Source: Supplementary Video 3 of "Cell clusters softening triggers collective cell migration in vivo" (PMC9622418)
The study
The authors study the cephalic neural crest of Xenopus laevis embryos, a cell population that migrates as a group over the head mesoderm. They test how cell stiffness, substrate stiffness, microtubule acetylation and the stretch-activated ion channel Piezo1 relate to this migration.

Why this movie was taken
It is an ex vivo dispersion assay. Neural crest clusters are dissected from embryos, left to attach to a stiff substrate (in this assay, a fibronectin-coated glass-bottom dish) and filmed. Four labelled panels: control (top left); GsMTx4, an inhibitor of stretch-activated channels (top right); Piezo1-MO, a morpholino that knocks down Piezo1 (bottom left); Piezo1-MO + HypoAcet, the morpholino plus α-tubulin K40R, a mutant used to lower microtubule acetylation (bottom right). Grey is presumably transmitted light; cyan probably marks nuclei (injected nuclear RFP, recoloured), but the caption does not say. One picture every 6 min, 70 frames; printed clock 0 to 414 min. Scale bar 200 µm.

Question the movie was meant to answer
How do the cells of each cluster behave over time under the four conditions, and do the conditions differ?

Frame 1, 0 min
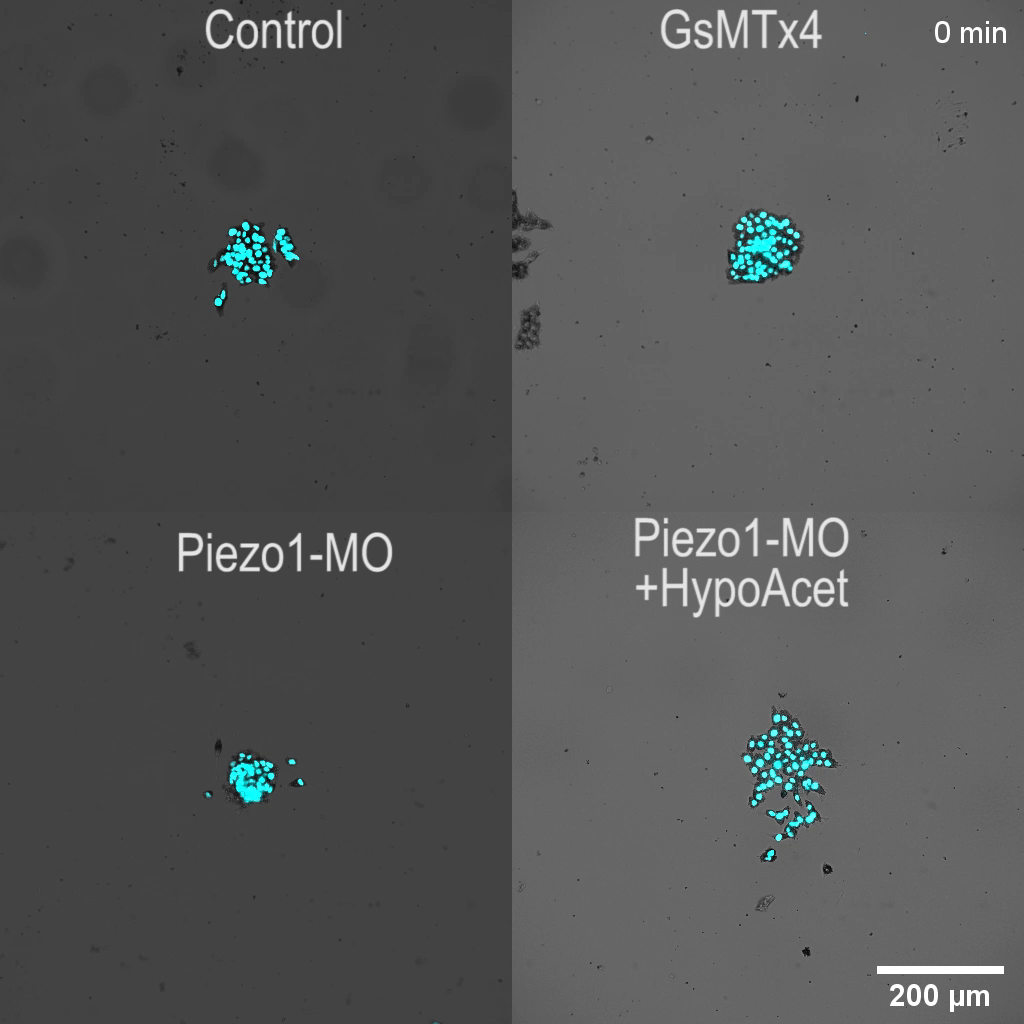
Cephalic neural crest cells are mesenchymal cells that have loosened, but not lost, their cadherin contacts. In other work on Xenopus, cells at a cluster's edge grip fibronectin through integrins and extend Rac-driven lamellipodia into free space, while contact inhibition of locomotion makes colliding cells retract and turn away. Co-attraction through secreted C3a opposes this scattering. On stiff fibronectin-coated glass, dispersion therefore reads out traction, protrusion and the release of cell-cell contacts. The experiment asks whether stretch-gated cation entry through Piezo1 tunes that balance, and whether lowering α-tubulin K40 acetylation, which can alter microtubule mechanics and cell stiffness, changes the outcome when Piezo1 is depleted. GsMTx4 tests channel activity acutely, though it is not specific to Piezo1.

The clusters start in different states. GsMTx4 cells form one cohesive sheet about 115 µm wide, with packed nuclei and a nearly continuous margin. Piezo1-MO cells sit in a smaller, crowded, probably multilayered mound with a few outlying nuclei. Control cells are mostly clustered, but a small group and a pair have separated. Piezo1-MO + HypoAcet cells are already flattened, spaced apart and protrusive, so attachment time or treatment may have given them a head start; later spread must be judged against this baseline.

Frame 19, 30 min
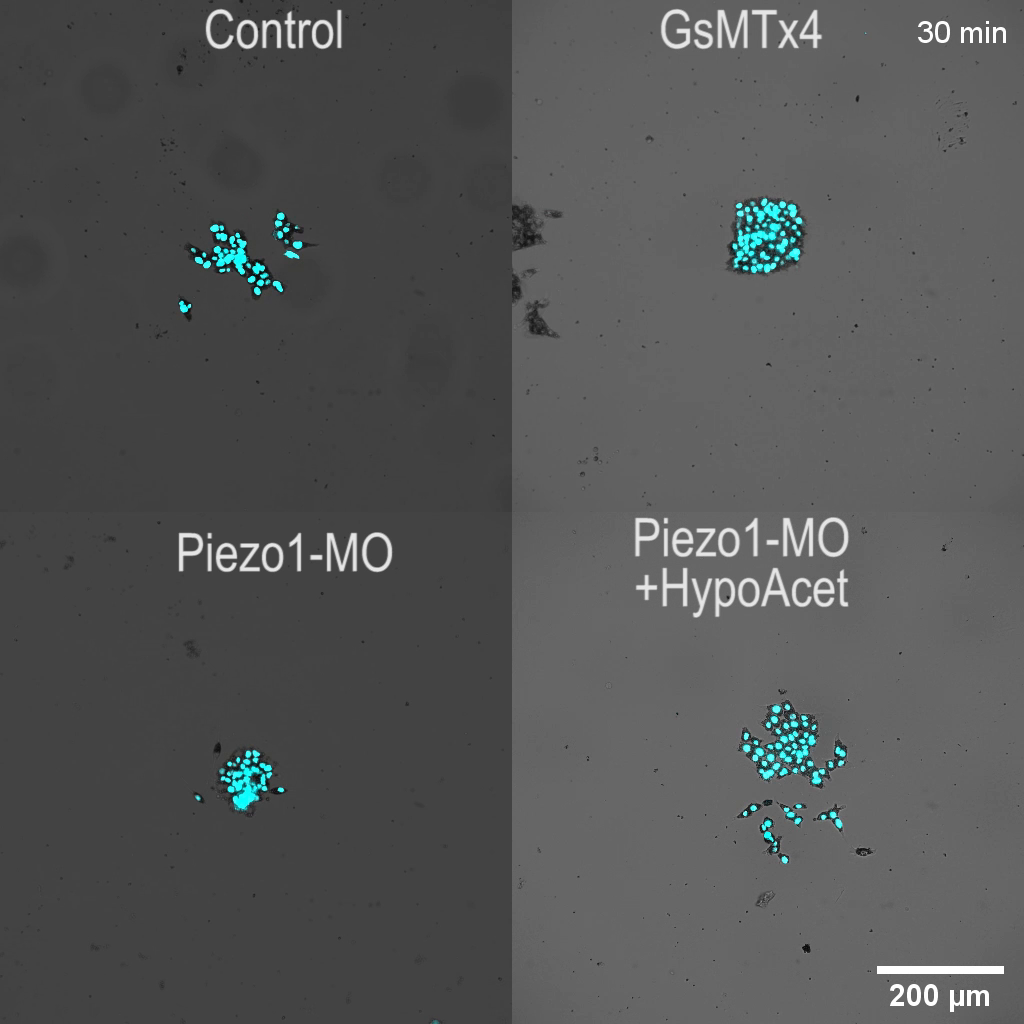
Control cells begin to pull their cluster apart, while GsMTx4 cells keep their contacts. The main control group stretches into lobes with thinning bridges, as expected if edge cells pull outward in opposing directions on junctions that are starting to yield. The detached control pair travels roughly 55-60 µm, nearly 2 µm/min, so these cells have good traction. The GsMTx4 sheet shifts about 15-20 µm without widening much, so its cells can still move and what is missing so far is separation.

Piezo1-MO cells mainly spread: the mound broadens and its nuclei become easier to resolve, probably as piled cells settle onto fibronectin. Outliers on one side return to the mound, perhaps through co-attraction, while one opposite moves slightly away.

Piezo1-MO + HypoAcet cells open a cell-free gap, and the detached cells split into small, elongated groups; most of the sheet stays together. This fits restored dispersal, but the head start still confounds it.

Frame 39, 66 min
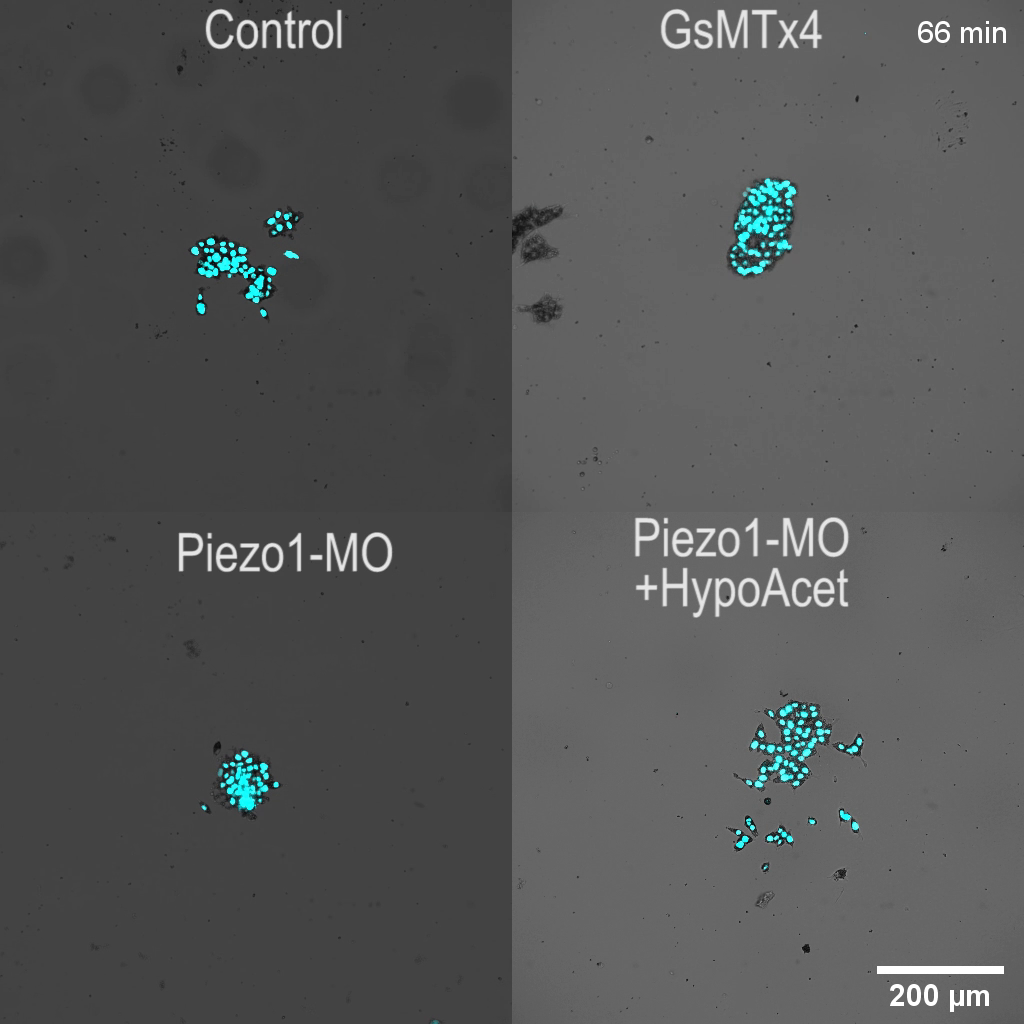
Neural crest cells are still remodelling their contacts, and separation is not one-way. Control cells partly regroup: the stretched main cluster gathers into two rounded lobes that are still joined, and the detached pair moves about 30 µm back toward it. My earlier reading of a steadily yielding cluster was therefore too strong. Co-attraction or elastic recoil of surviving junctions could explain this. Release still continues at one place: a single cell has just come free beyond the smaller lobe.

GsMTx4 cells pull on one another without letting go. One end of their sheet advances about 30 µm while the other stays nearly fixed, so the sheet lengthens to roughly 155 µm and narrows. Nuclei thin out near the fixed end, suggesting stretched cells or an incipient gap, yet no cell leaves. The cells clearly generate traction; junctions probably still bear it.

Piezo1-MO cells hold a rounded mound and retain an outlier close by.

Piezo1-MO + HypoAcet cells continue to separate: a small group leaves the sheet's flank, and the already detached groups shed single cells. This supports easier contact release, though the head start remains.

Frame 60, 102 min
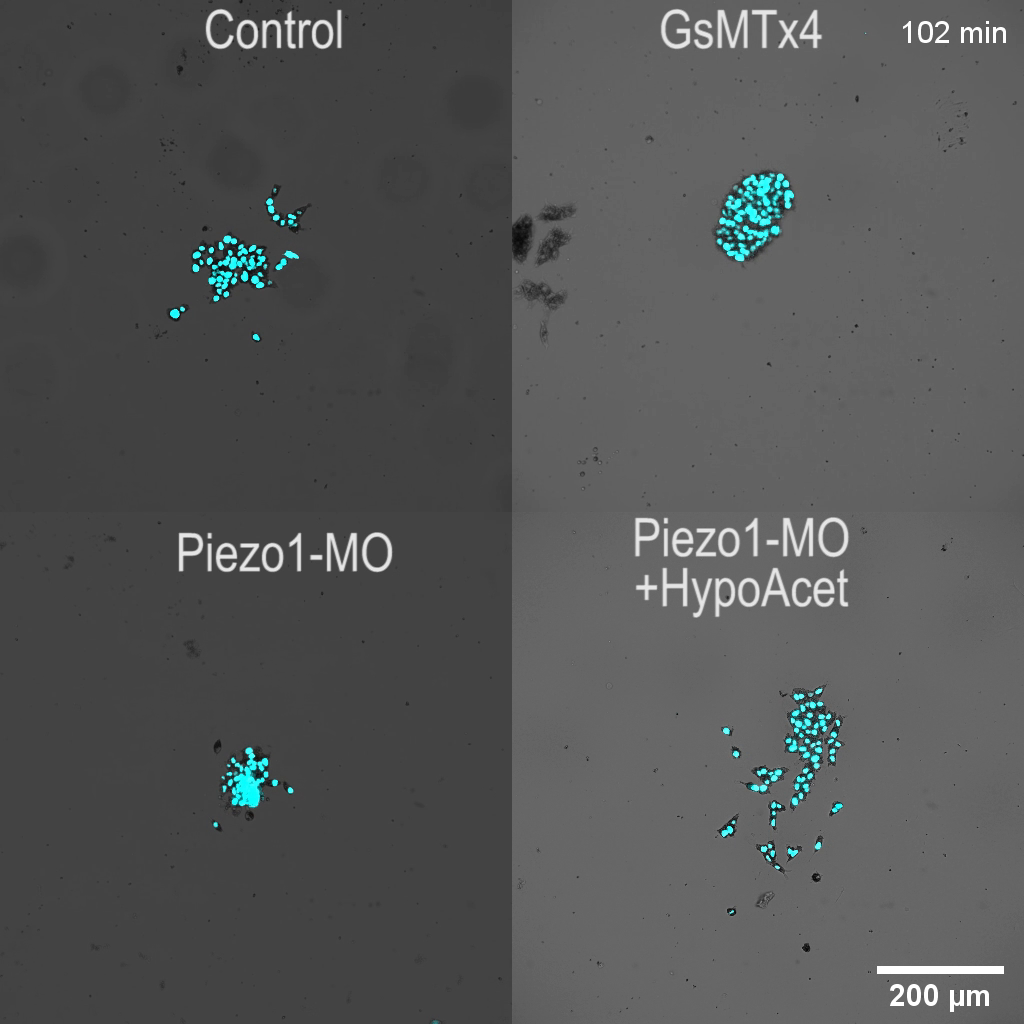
Control cells keep their core together while releasing cells at its edge. The two lobes fuse into one mass, whereas an edge pair and a single cell each move about 40 µm outward, and two more cells come off the opposite flank. The detached upper group opens into a curved chain. Outward traction probably breaks the weak edge contacts while co-attraction and surviving junctions hold the core.

GsMTx4 cells recover from stretch without breaking. The lagging end draws in by roughly 20 µm, the sheet rounds into a broader oval and the nucleus-poor region fills. That makes the incipient gap I suggested unlikely to have been a lasting rupture. No labelled cell leaves.

Piezo1-MO cells stay crowded, with nuclei overlapping more on one side of the mound, probably stacked. Two cells move out on one flank, and an outlier on the other side crawls about 33 µm, nearly 1 µm/min, yet skirts the mound rather than heading off. Depleted cells can therefore migrate; release is rare rather than absent.

Piezo1-MO + HypoAcet cells break up most: a group and two singles lie free beside the thinning sheet, which trails a narrow stream. The earlier flank group is no longer distinct and probably rejoined, so contacts remain reversible here too.

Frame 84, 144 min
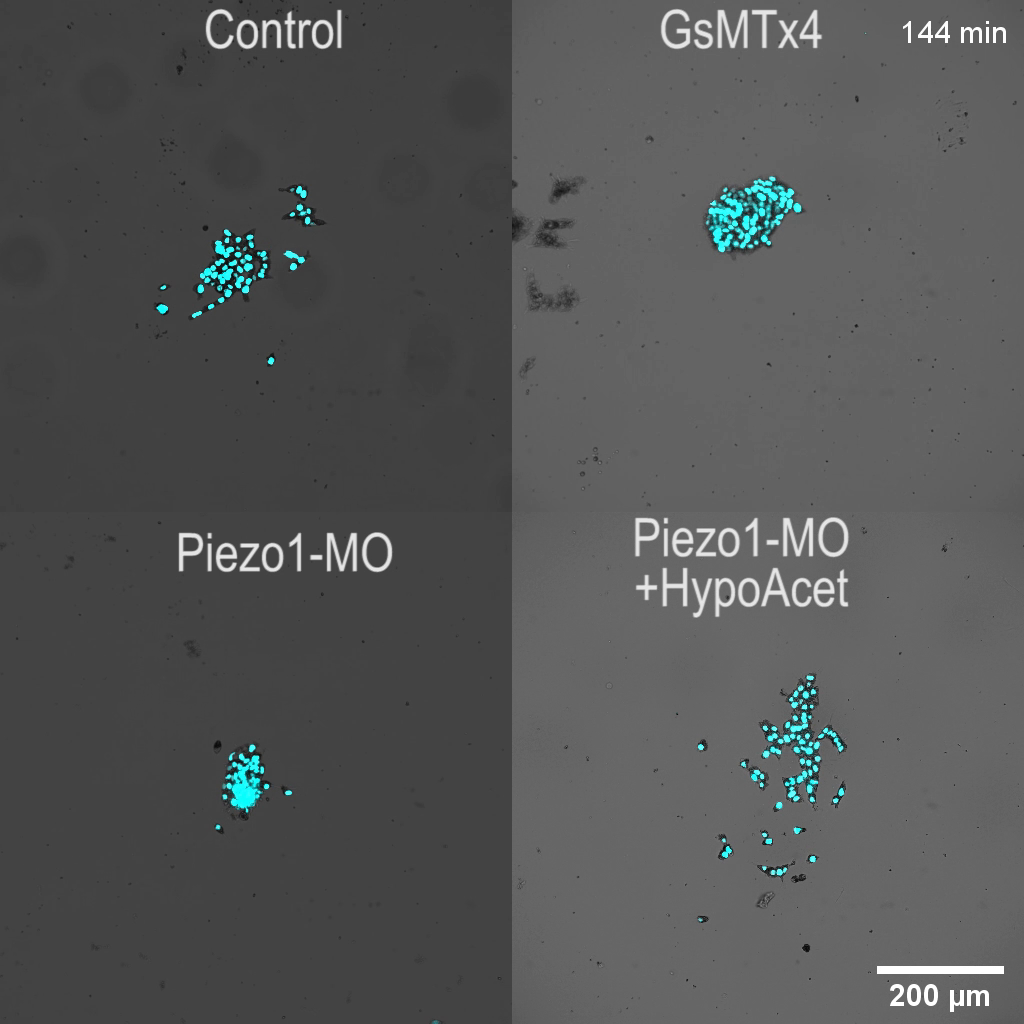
Control cells continue to disperse from the edge inward rather than by the whole cluster falling apart. A file of about four cells strings out from the core, still joined end to end, as if a leading cell pulls its followers on surviving junctions. The free single cell travels another 40-45 µm, about 1 µm/min, and the upper chain gathers into a compact group while moving away.

GsMTx4 cells turn their motility into reshaping: one corner advances, the opposite end draws in and the sheet's long axis swings round, yet no labelled cell leaves. Unlabelled, probably cellular clumps nearby move separately, but their identity is unknown.

Piezo1-MO cells lengthen their mound slightly and take back one flank cell; the other outliers barely travel, suggesting weak escape or strong recapture.

Piezo1-MO + HypoAcet cells open their sheet into thin, branching strands, so release now reaches its interior, while two singles each move nearly 50 µm. This strengthens the case for restored dispersal, despite the head start.

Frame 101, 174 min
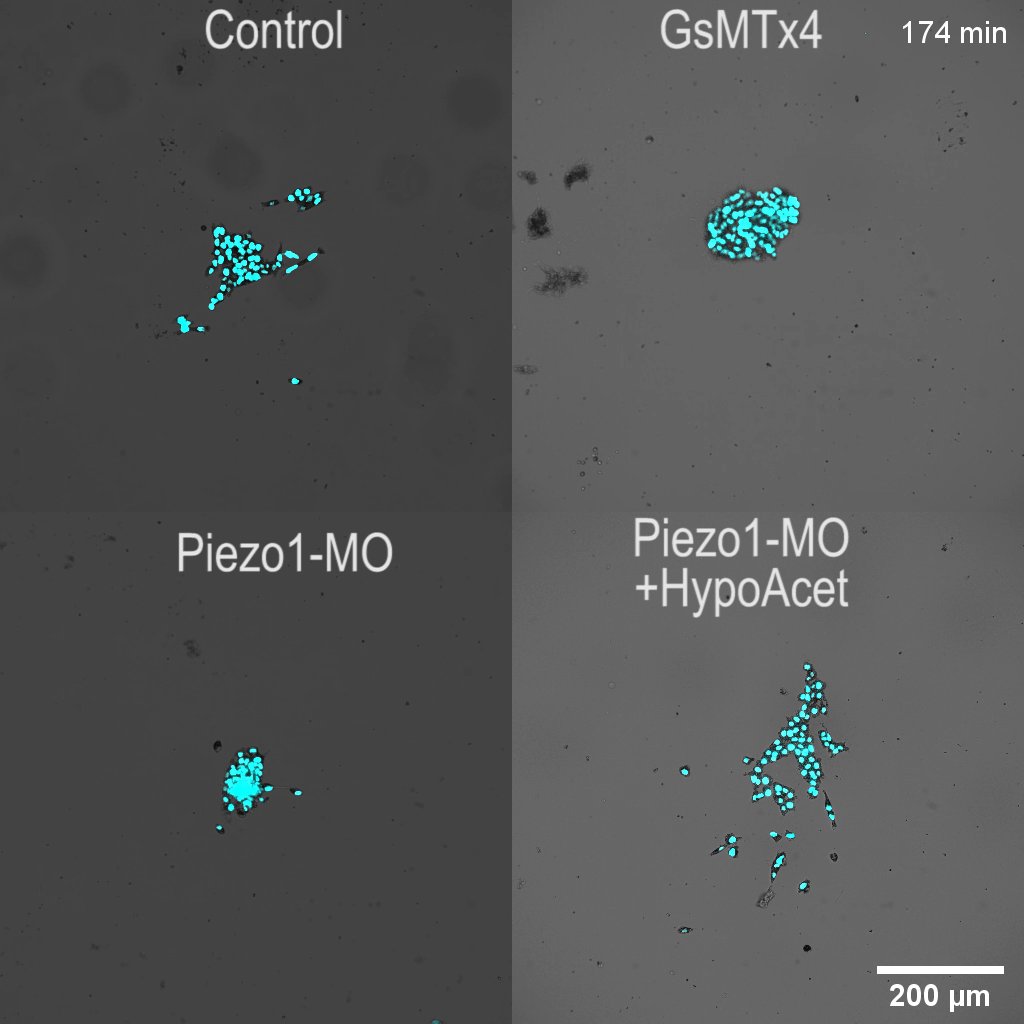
Control cells exchange neighbours at the edge while their core stays together. The outer end of the file breaks away from its base and joins the two free cells ahead, so followers can drop one contact and make another; the file's base shortens toward the core. On the opposite side, core cells reach the free pair and a thin stream forms, with elongated nuclei suggesting stretch. The far single cell travels about 50 µm, so the weak net spread reflects continued contact-making, not poor motility.

GsMTx4 cells smooth their sheet into a fuller oval and shift slightly, still losing no labelled cell. Piezo1-MO cells keep a compact mound; one outlier gains only about 15 µm and another barely moves.

Piezo1-MO + HypoAcet cells remain loosely connected: the detached flank group links up with a sheet branch, partly enclosing a gap, while some free cells stretch into spindles and two singles move roughly 30-45 µm. Dispersal here therefore also includes rejoining, probably through co-attraction or chance encounters.

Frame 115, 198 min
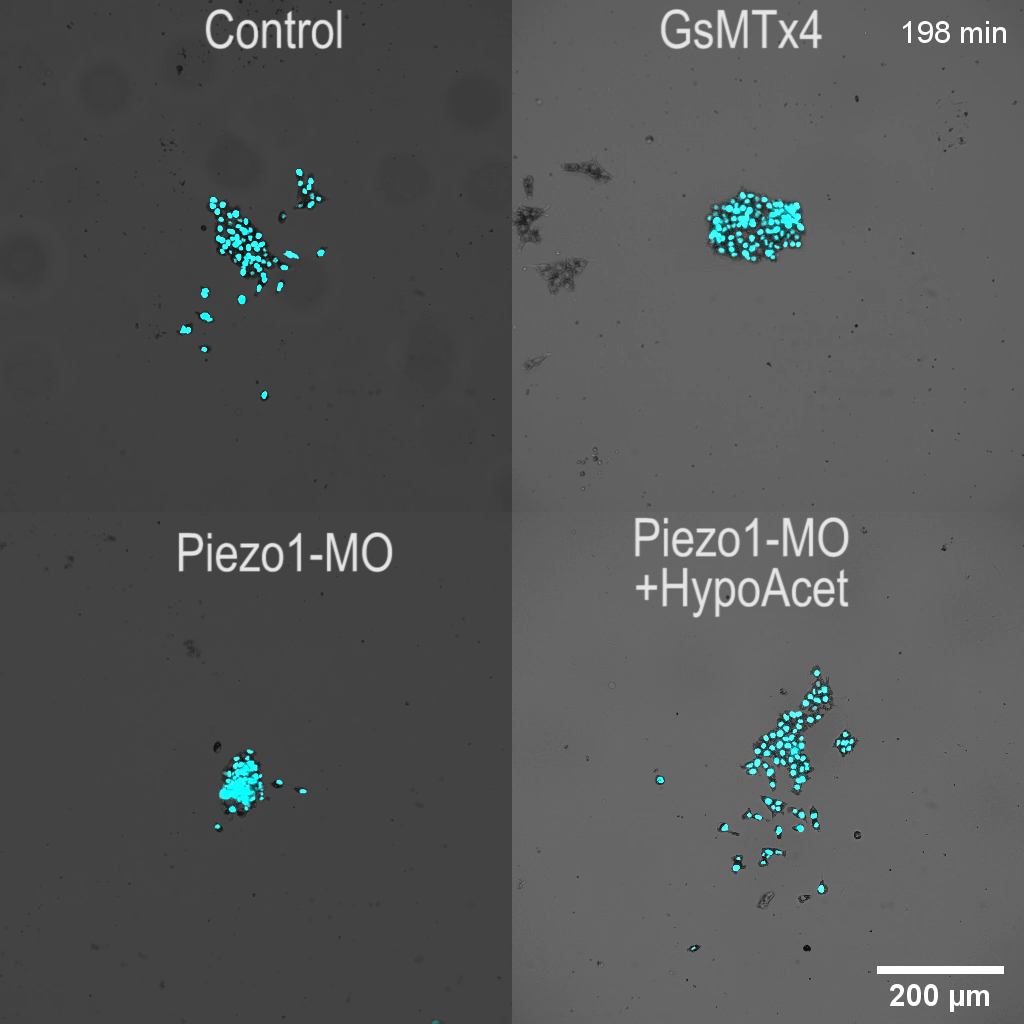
Control cells now release contacts along several edges while their core stays joined. The base of the file separates from the core, and its outer clump loosens into spaced single cells. The thin stream on the opposite side also separates into individual nuclei. The core draws out into a spindle, probably pulled from both ends. The far single cell moves about 50 µm and slows near the end, so its motility is intermittent.

GsMTx4 cells lengthen their sheet slightly and still release no labelled cell. Nearby unlabelled clumps flatten and one becomes spindle-shaped, which strengthens their reading as cells. If they share the drug, it does not block spreading.

Piezo1-MO cells let one flank cell go by about 15 µm; the mound and other outliers scarcely change.

Piezo1-MO + HypoAcet cells break the recent link around the gap, and the remaining sheet gathers into a broad lobe. Below it, cells scatter as singles and pairs, while a right-hand flank group rounds up clear of the sheet. Rejoining was therefore transient, consistent with readily reversible contacts.

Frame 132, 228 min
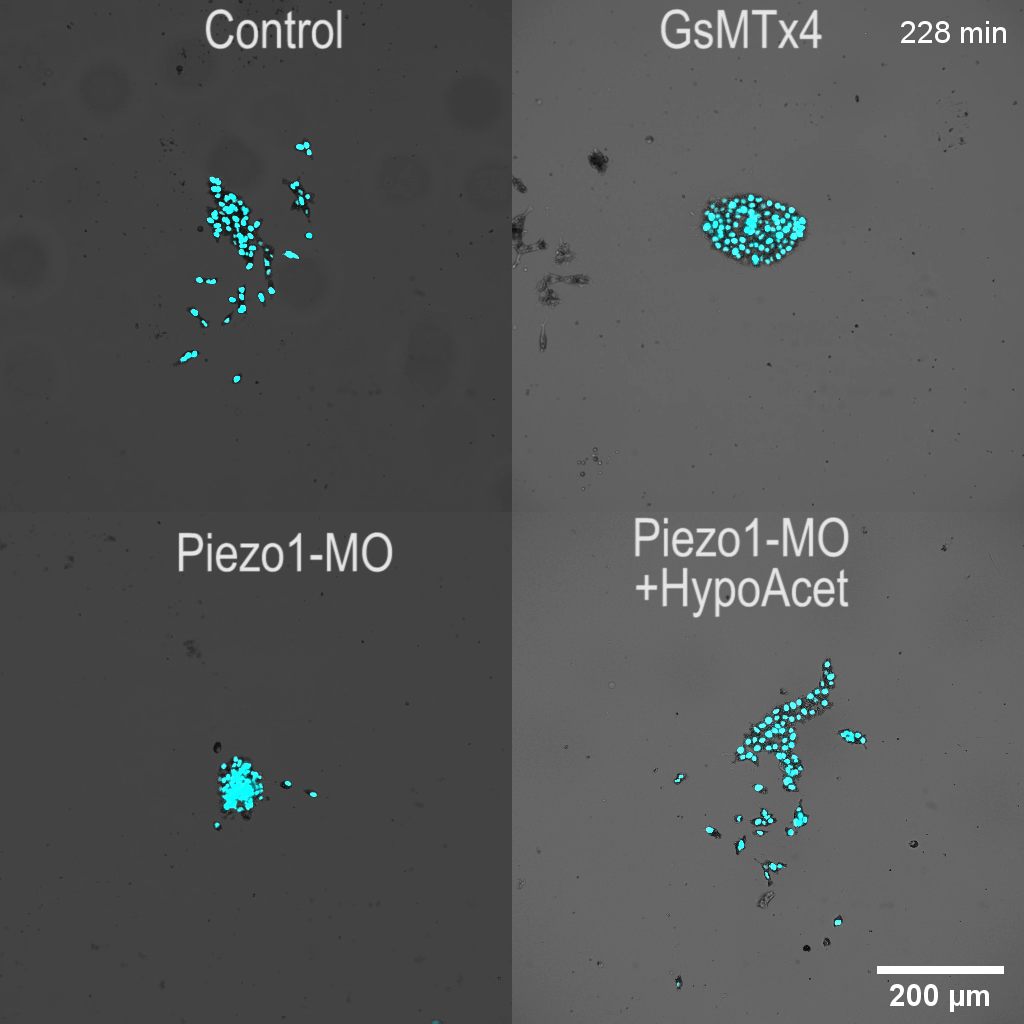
Control cells now release contacts within their satellite groups and at the core's edge. The upper group divides: two or three cells move away while the rest stay linked. At the core's opposite end, cells trail out in a narrow file with faint, stretched nuclei, probably under tension. The far single travels about 50 µm but curves back toward its neighbours, so motility alone does not guarantee net spread.

GsMTx4 cells even out their spacing and lengthen into a lens-shaped sheet about 160 µm long, slightly beyond their earlier stretch, without shedding a labelled cell. Nearby unlabelled clumps, however, split into smaller groups while one rounds up. If they share the drug, separation is not universally blocked; their identity remains unknown.

Piezo1-MO cells round their mound, while two outliers creep only about 15 µm outward.

Piezo1-MO + HypoAcet cells draw their sheet into a narrow, branched band. Two distant singles each move roughly 60 µm outward, another returns, and nearer cells regroup into small clumps, so escape and re-contact continue together.

